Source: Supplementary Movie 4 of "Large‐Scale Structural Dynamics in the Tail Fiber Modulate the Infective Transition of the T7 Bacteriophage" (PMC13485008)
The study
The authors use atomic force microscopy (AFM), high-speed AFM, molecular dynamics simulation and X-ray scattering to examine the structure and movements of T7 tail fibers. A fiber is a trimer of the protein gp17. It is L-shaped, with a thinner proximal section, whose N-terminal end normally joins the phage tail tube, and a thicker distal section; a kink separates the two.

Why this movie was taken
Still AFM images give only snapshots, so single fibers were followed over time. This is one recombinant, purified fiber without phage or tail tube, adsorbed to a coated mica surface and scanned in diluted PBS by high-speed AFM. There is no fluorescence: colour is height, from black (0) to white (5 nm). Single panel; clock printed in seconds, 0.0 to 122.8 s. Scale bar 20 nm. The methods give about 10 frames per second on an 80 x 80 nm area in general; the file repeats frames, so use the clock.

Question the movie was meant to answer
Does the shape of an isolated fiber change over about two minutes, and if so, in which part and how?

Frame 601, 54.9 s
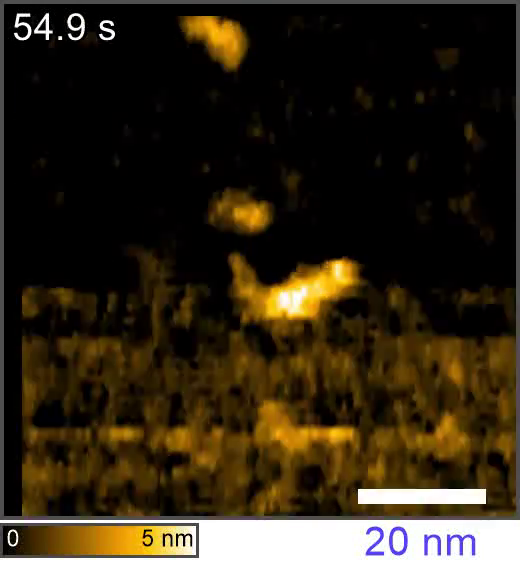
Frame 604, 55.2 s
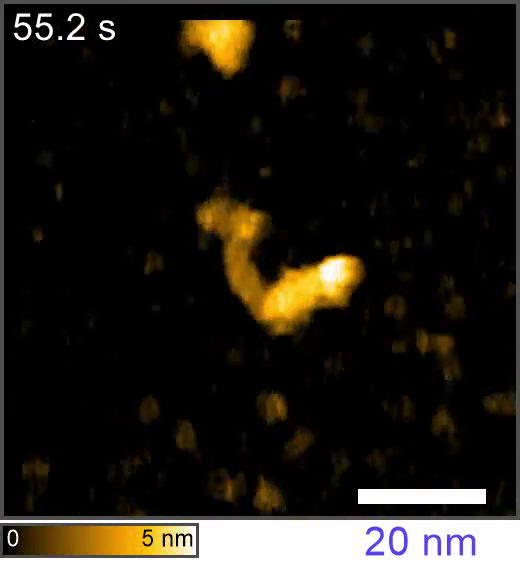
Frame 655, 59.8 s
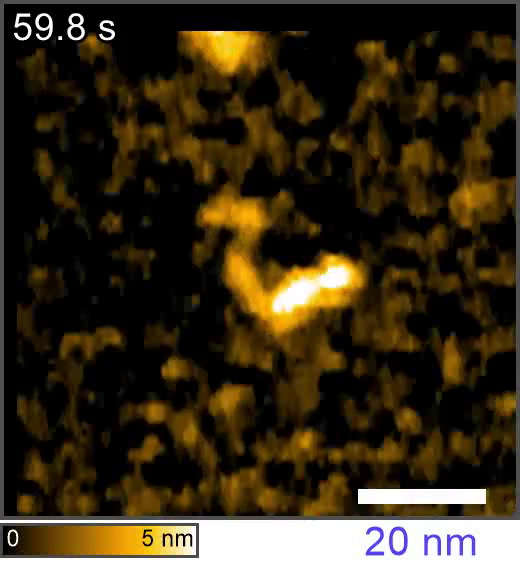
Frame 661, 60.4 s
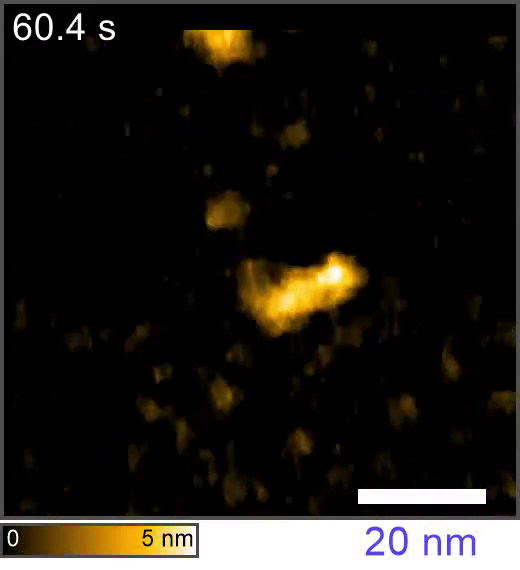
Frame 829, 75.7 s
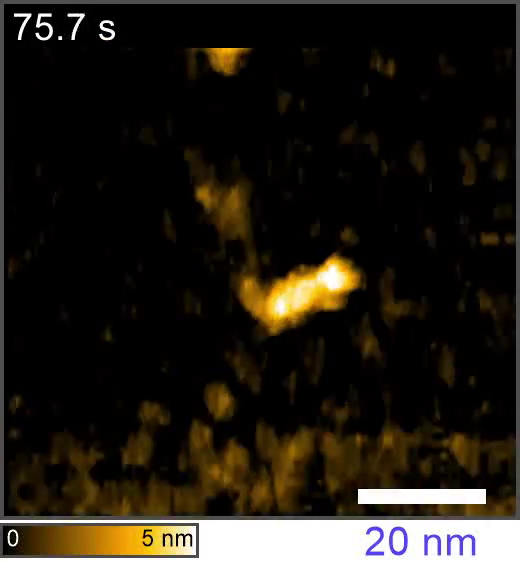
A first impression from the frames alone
The coiled-coil section fails in discrete steps with long dwells, not in one continuous unzipping. Seen: the straight shaft bends at about 54.1 s and stays near full height. Its middle drops from about 2 nm to about 0.5 nm between 60.1 and 60.4 s. A stub of about 8 nm at about 1.3 nm height then survives some 16 s before dropping to about 0.6 nm between roughly 76.5 and 80 s. The distal section does not lose height in step. Inference: the gp17 trimer has at least two separately stable stretches. The middle melts first, and the part next to the distal domains is held longer by their fold. A bent but still tall intermediate lasting about 6 s suggests that buckling precedes strand separation. The background asks only whether the shape changes; an ordered failure pathway goes beyond that.

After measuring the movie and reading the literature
Phage fiber shaft fails in abrupt steps
In one phage tail fiber, the thin shaft first bent, then most of it vanished from the height map within one scan, and a short stump held for about 16 seconds before shrinking; the paper's own time plot already shows these jumps, and whether the scanning tip caused them is untested.

What cannot be tested comes first: there is one fiber, no second failure in the five other movies, and no change of tapping force. Cause and mechanism therefore stay open.

The thin shaft of the T7 tail fiber is thought to be three helices wound together. In this movie the shaft disappears while the thick distal section stays. The first reader said it fails in discrete steps with long dwells. I measured shaft height at each distance from the kink, following the shaft as it bent.

The observation holds for this fiber. At 54 s the shaft kinks: the lower part stays about 2.2 nm tall, but a 1.6-nm neck appears 9-11 nm from the kink. Between two scans, 60.0 and 60.3 s, height beyond about 7 nm collapses. A stub then keeps its length for nearly 16 s, and at 76 s it shortens abruptly to 5-5.5 nm. Two steps beat continuous loss in three of four zones, also when noise is allowed to be correlated (p = 0.01), and the same step finder sees nothing of that size in quiet stretches. The fourth zone, 3-5 nm from the kink, speaks against a purely stepwise account: it fades over about 5 s and gradual loss fits equally well (p = 0.70). Distal height is unchanged, so this is not a display effect.

The interpretation is only partly supported. Block-like loss toward the hinge is seen. That the middle melts first is not: nearly everything between stub and globules goes in the same scan, after the N-terminal globules had splayed. Separated strands are never resolved; in the end the gap is at background and most raised volume is missing. Strand separation is likeliest, but mobile strands that the tip cannot trace, or detachment, remain possible. Background disturbances lie near the bend and the 60-s step, but a shift test makes the link only suggestive (p = 0.05 to 0.25), and similar disturbances elsewhere did nothing. Tip damage is known in HS-AFM and not excluded here.

The paper analyses this event. Its Figure 6b kymogram visibly contains the 54, 60 and 76 s breaks and the stub, and Figure 6a shows the bent state; the text says unwinding is partial, then complete, and halts at the hinge. Figures 3-5 show other fibers without collapse. The other isolated-fiber movies last at most 42 s, too short for a test.

What remains as new is small: timings and a model comparison for a published kymogram. The decisive test is many fibers at several tapping forces: intrinsic blocks should fail at fixed positions whatever the force, tip damage should shift with it.

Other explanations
1. Tip-driven failure (about 40% that the tip triggered at least one step; can be true together with the main reading). For: disturbed scans at 54.8 s and at 59.8-60.0 s, directly before step 1; HS-AFM tips can break streptavidin-biotin (PMC7496922). Test: circular-shift, 2 of 3 events near a disturbed scan, p = 0.05 to 0.13 depending on threshold; counting only disturbances before the event, 1 or 2 of 3, p = 0.05 to 0.25. So the link is suggestive only, and 54.8 s falls after the bend. Against: equal or larger disturbances at 14, 25, 41 and 44 s caused no step, and distal height before the events was normal or high, giving no sign of harder tapping.
2. Loss of surface attachment: intact or partly paired shaft becomes mobile and escapes the tip (about 30%). For: gap at background, volume lost. Against: globule patch stays put and the stub shortens further.
3. Breakage and removal of shaft material (about 10%). For: missing volume. Against: faint links in the dwell.
4. Imaging or display change (about 2%). Against: local, permanent, distal height unchanged.
5. Continuous loss: rejected at 5-9 nm for the models tried; not rejected at 3-5 nm, p = 0.70.

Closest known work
Nearest: PMC13485008 (source, opened in passages): same molecule, same event, kymogram plotted. Left as new: only the change points, the dwell (about 16 s), the separation of bend from loss, and the model comparison, in one fiber. PMC10888245 (opened in passages): HS-AFM of the trimeric laminin coiled coil, about 2 nm tall, bending at a hinge with predicted partial unwinding; no stepwise collapse found in the passages read. PMC7496922 (opened in passages): HS-AFM tip disrupts streptavidin-biotin; same artefact risk, other system. Abstract openings only: PMC12035854, forced unfolding of fibrin with triple coiled coils; PMC5940241, stable three-helix intermediates of talin and alpha-catenin under force. No paper reporting dwell times for gp17 shaft failure was found in 7 searches.

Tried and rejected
Imaging gain or offset: rejected. Continuous models: rejected in 3 of 4 zones with autocorrelated noise, not in the 3-5 nm zone. Tip link: my first estimate (about 4% by chance) did not hold up; the circular-shift test gives p = 0.05 to 0.25. First distal-orientation tracker was contaminated by the shaft before 54 s and replaced by correlation alignment. Height at 11-18 nm not used to judge the coil during the bend, because the globules move into that zone. Movies S2 and S3: no collapse, but too short to test. Force dependence and more fibers: no data available.

